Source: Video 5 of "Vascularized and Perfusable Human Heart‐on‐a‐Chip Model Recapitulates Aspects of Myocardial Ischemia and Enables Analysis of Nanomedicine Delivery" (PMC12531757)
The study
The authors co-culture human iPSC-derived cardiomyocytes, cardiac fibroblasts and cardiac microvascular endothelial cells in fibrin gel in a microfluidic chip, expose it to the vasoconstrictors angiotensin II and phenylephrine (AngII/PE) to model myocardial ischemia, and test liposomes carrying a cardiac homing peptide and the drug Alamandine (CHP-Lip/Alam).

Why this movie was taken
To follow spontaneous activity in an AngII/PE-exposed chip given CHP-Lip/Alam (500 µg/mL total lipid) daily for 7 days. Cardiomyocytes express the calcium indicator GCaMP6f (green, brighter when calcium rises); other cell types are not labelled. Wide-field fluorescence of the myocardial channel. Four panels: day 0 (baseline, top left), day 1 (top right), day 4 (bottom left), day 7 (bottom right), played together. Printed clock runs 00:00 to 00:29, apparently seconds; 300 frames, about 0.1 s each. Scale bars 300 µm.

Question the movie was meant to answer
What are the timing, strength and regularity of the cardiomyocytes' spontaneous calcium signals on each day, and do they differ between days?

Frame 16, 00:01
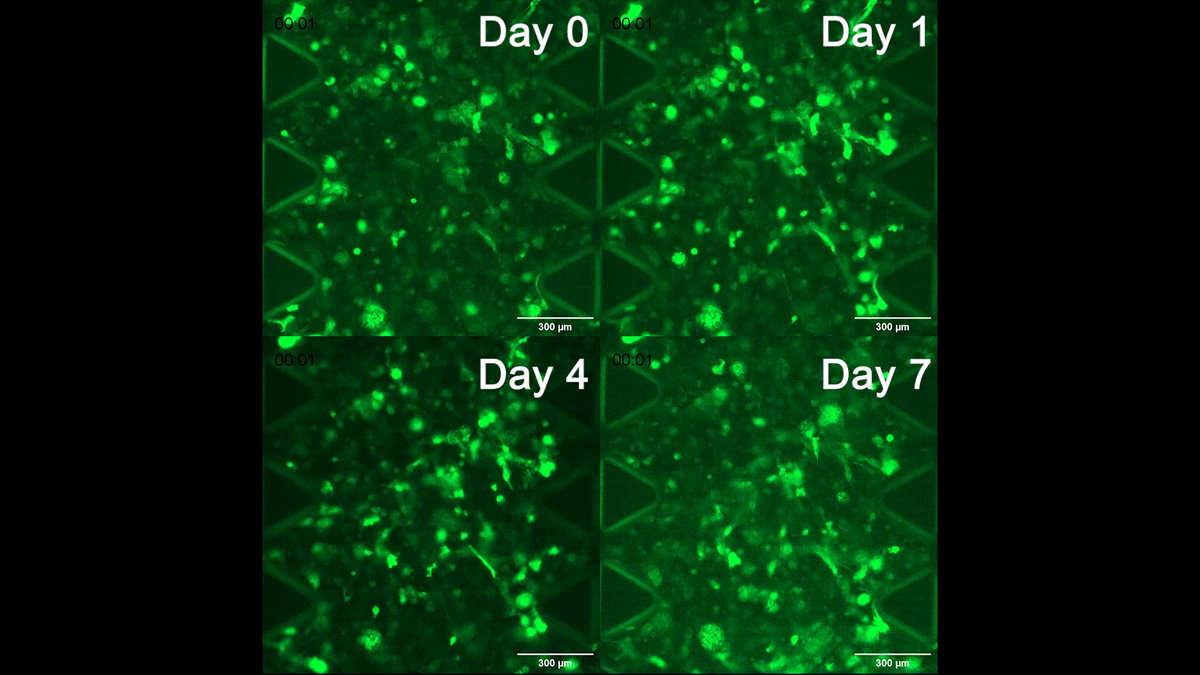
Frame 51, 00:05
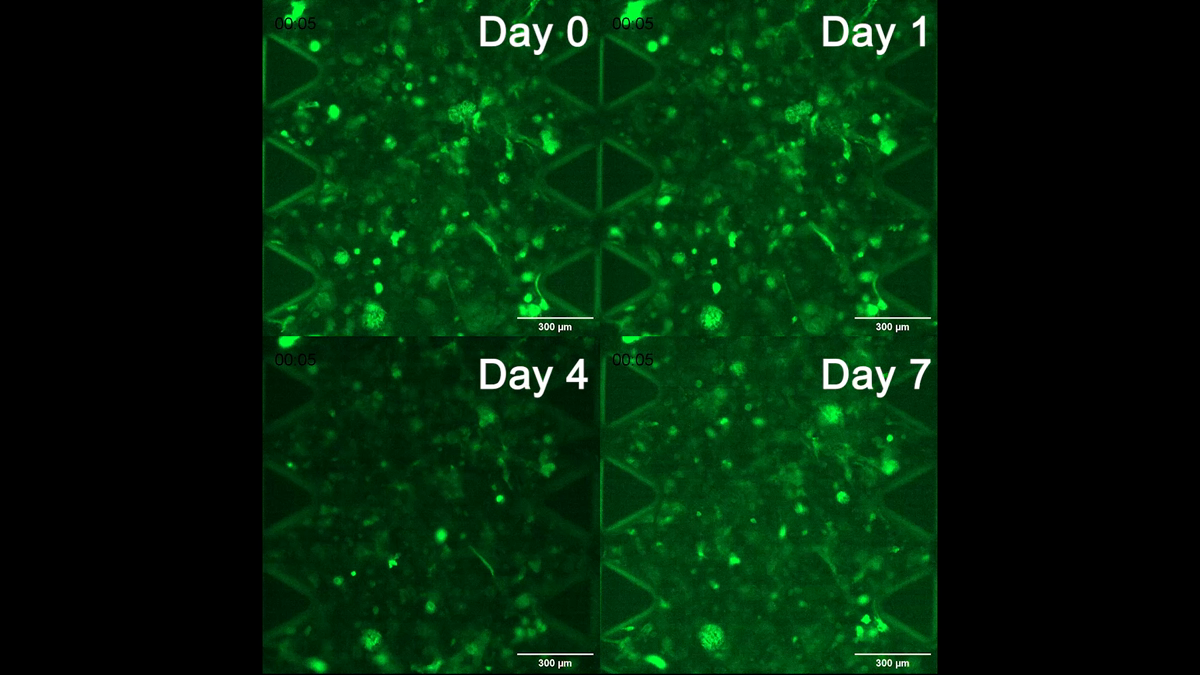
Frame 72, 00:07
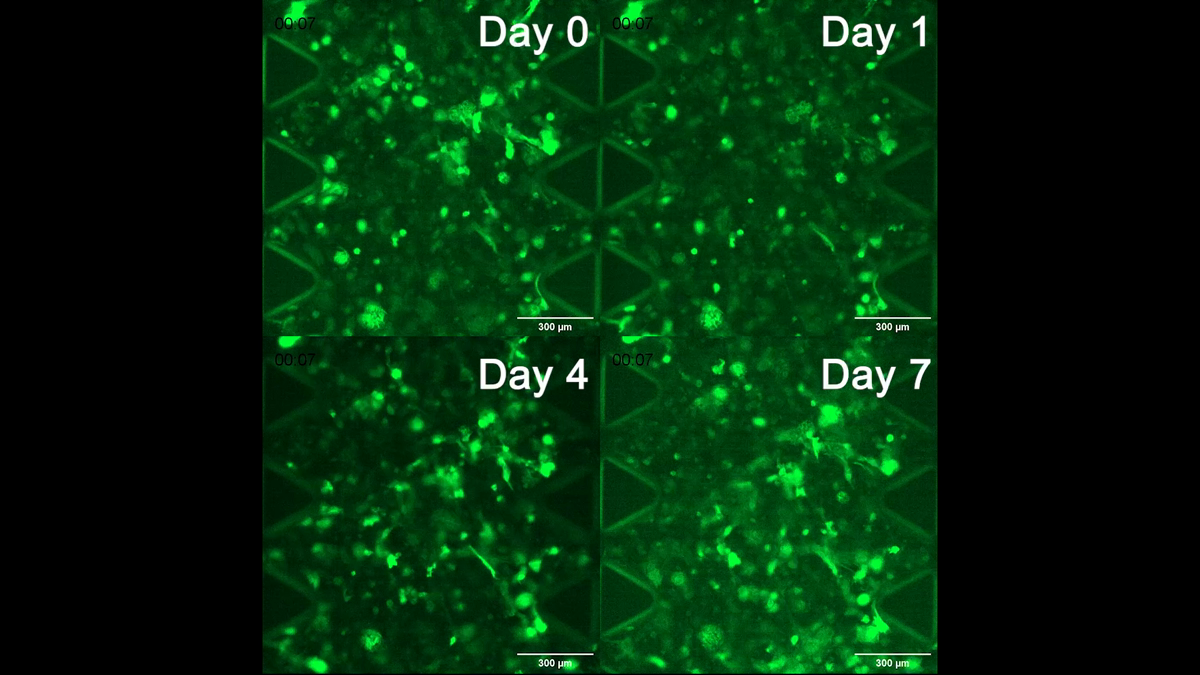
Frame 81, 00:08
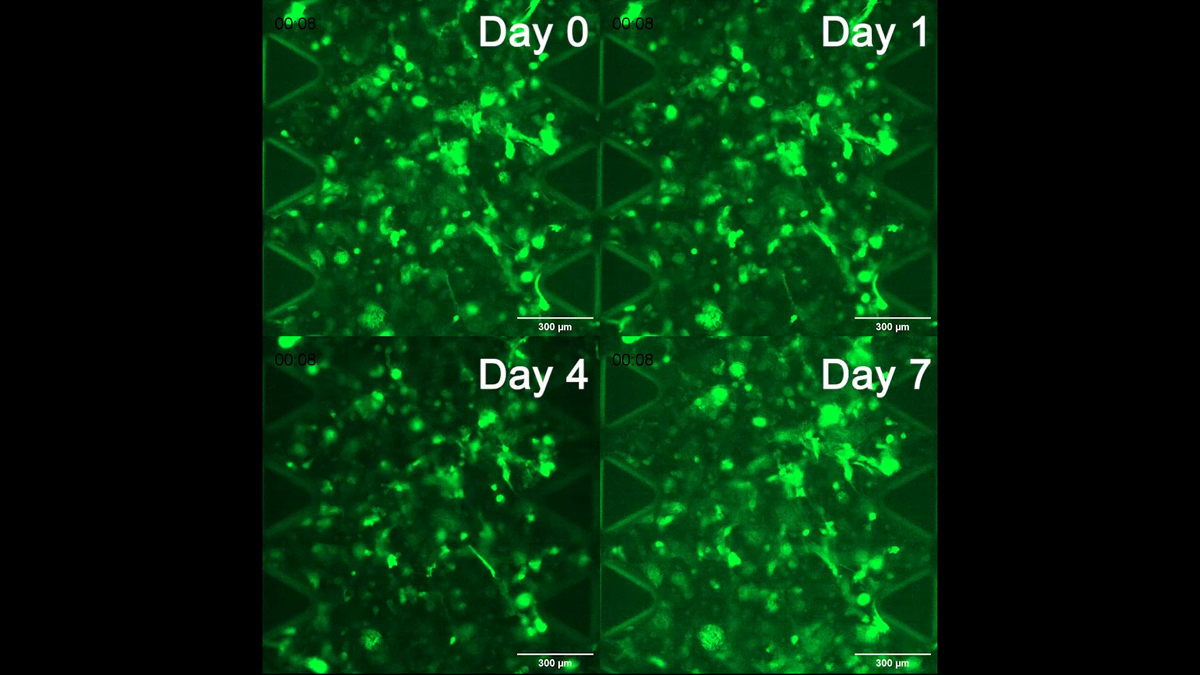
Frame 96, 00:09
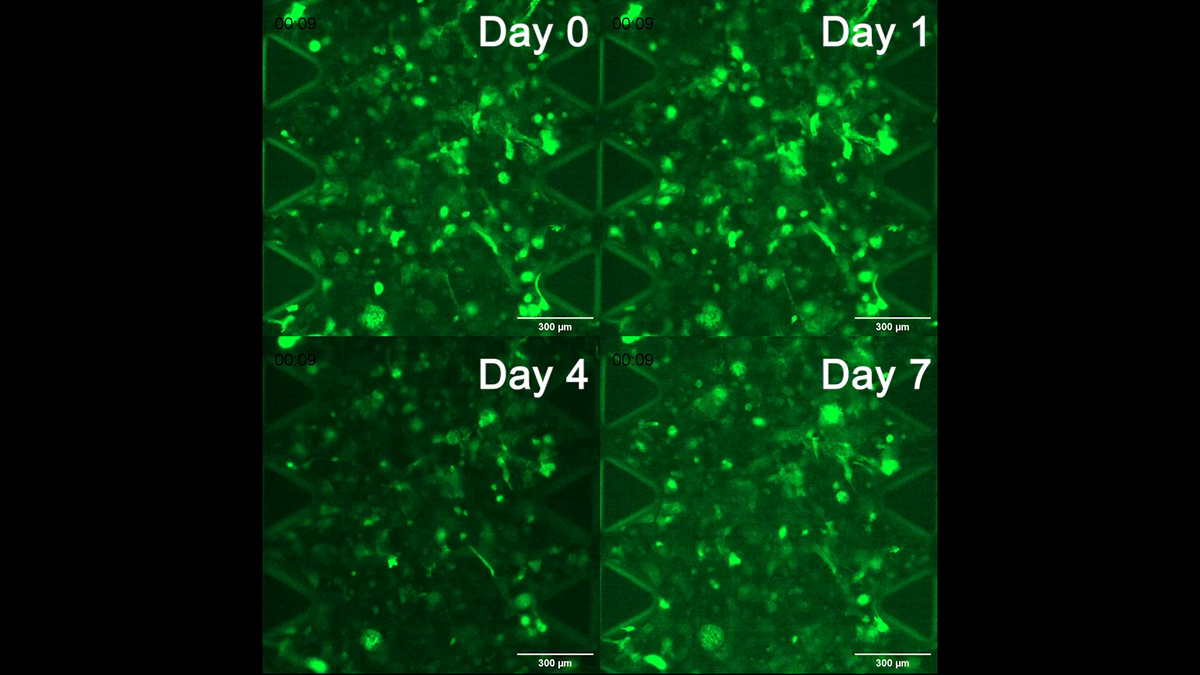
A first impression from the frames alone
Two day 4 pacing sites slide through each other without capture, so the apparent wave may partly be a phase pattern. Seen and timed in the notes: the left-hand cells lead the lower cells by about 0.4 s in beat 1, are level near beat 4 and follow by beat 6. Their mean cycles are about 5.9 and 5.75 s. A steady slip of about 0.15 s per beat through zero is not what one focus driving a conducting sheet would give. Inference: the two sites are separate oscillators with nearly equal periods, and neither captures the other while their lag is shorter than the conduction time. Part of the very low apparent speed may then be phase difference rather than travel time. The model predicts that the slip stops, and the left site locks, once its lag reaches the conduction delay, as seems to have happened on day 1 at about 0.8 s.

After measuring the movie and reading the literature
One heart-cell patch slips against its neighbours
On day 4 of one chip, a small patch of heart cells (8 of 125 spots that could be timed) beats slightly slower than its surroundings and slides from leading to trailing, while 111 of the 125 keep a fixed place in the activation order.

What cannot be tested comes first: the movie holds one chip and five or six beats per day, with no pacing, so coupling is inferred and the predicted locking lies beyond the clip. I did not test the other movies for a slide through zero.

The slide itself is real. On day 4 the left post cells fire 3.5-3.9 frames before the elongated cell in beat 1, level by beat 3, and about 3.6 after it in beat 6. The drift, 1.4 frames per beat, holds at four thresholds; measuring error is about 0.04 frame. Raw frames agree.

It is confined to a small patch. Of 159 bright spots, 125 could be timed against the reference: 111 keep a fixed place, and all 8 strong positive drifters lie together at the left. Two others drift cleanly elsewhere, and 34 are out of step altogether. So day 4 is one large sheet led from the lower right, a separately beating patch, and scattered loners. I accept 'separate oscillators' but not 'two pacing sites' for the tissue, since only one faint spot follows the patch.

Across days the same cells lead on day 0 (5 of 5 beats), lead once and then trail on day 1, and trail on day 7, though lags there still shift by 1-2 frames. Had the day 0-1 link persisted, the patch should have fired the top cells early in day 4 beats 1 and 2. Two of two top cells did not: they fired 7.3 and 5.1 frames later, on the sheet's schedule. The upper-right cluster agrees only at beat 1, and other sites are uninformative. This is a narrow test, borrowing its delay from other days. It favours a slowed or blocked link over collision in unchanged tissue; collision across a slower link remains open.

The speed inference is not supported. The sheet's lags do not slip. The clock is the likelier culprit: Methods give 10 ms capture, rates are near 1 Hz, and Fig 6B, read by eye, gives periods near 0.6 s, yet the stamp adds one unit per ten frames. The same Methods mention recordings over 30 s, so this stays an inference. At 10 ms per frame the straight-line speed is 1.4-2.8 cm/s and the drift about 15 ms per beat.

Groups at different rates appear in both other calcium movies analysed, small in the probable healthy one, large in the probable AngII/PE one. Fig 6B shows out-of-step bands without lag analysis. Intermittent synchrony through weak links is known (PMC3123623), as is parasystole with conduction delay (PMC12900431). What remains new is only the setting: one timed patch in one chip.

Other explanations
1. Two foci whose waves collide in tissue with unchanged delay (reader's model). For: the slide stays inside the lead and lag seen on other days; days 1 and 7 show the patch trailing at a nearly fixed lag. Against: 2 of 2 top cells not pre-excited on 2 beats; no drifting zone seen beyond the 8 patch ROIs. 0.25. 2. Collision across a much slower link: not excluded, and part of the favoured account. 3. Patch fully isolated on day 4. For: many spots in the field are uncoupled (34 of 159 outside the window). Against: near-fixed relation on days 0, 1, 7. Cannot be separated from a slowed link with 6 beats. 4. One outside wave reaching both sites by paths of changing delay. For: the patch touches the cropped left edge. Against: one delay would have to change by 7 frames while 111 of 125 ROIs stay flat. 0.05. 5. Measurement or display artefact: same at 4 thresholds, error 0.04 frame, no duplicates, 6 of 6 controls flat. <0.02. 6. Slow return towards locking: patch intervals shorten from 60 to 58, but so do the sheet's; undecided with 5 intervals. No saturation of the lag is seen, so the reader's locking prediction is untested.

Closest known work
Nearest: PMC3123623 (opened, passages): two cardiomyocyte networks joined through fibroblasts lose and regain synchrony, asynchronous spells under 30 beats, slower conduction with more fibroblasts. Same: heart-cell groups with weak links that lock intermittently. Left as new: only the setting, i.e. one patch in 3D human tissue timed on four days with a lag sliding through zero on one of them. PMC12900431 (opened, passages): parasystole model with conduction delay into and out of a focus, from human iPSC-CM spheroids and ECGs. Same: drifting relation of a separate focus, delay included. Differs: no imaging of two foci in one tissue. PMC4452796 (opened, passages): rat monolayers on PDMS have more activation sites, less stable rhythm, lower Cx43. Same: shifting origin. Differs: 2D, no lag drift. PMC8178324 and PMC12666964: abstracts only.

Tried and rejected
Frame duplication or loss (none); threshold dependence (none); cell-picking bias (ROI-wide scan isolates the same patch); fixed-window onsets, which fail for spots at other rates such as (178,197) and LR_b and were replaced by event detection; phase slip as cause of slow activation in the sheet (lags constant); lag saturation (not seen in 6 beats). LpostLow and Lbel have extra or unrelated events on days 0 and 1 and were left out of the day-to-day comparison; upper-left spots (68,96) and (93,97) are out of step on days 0 and 1 but fixed at about +8 on day 4 and +14 to +15 on day 7, so links differ between spots and days. Not run: zero-crossing slide in other1 and other2, formal interval correlation (too few beats), measured Fig 6B periods (read by eye only).

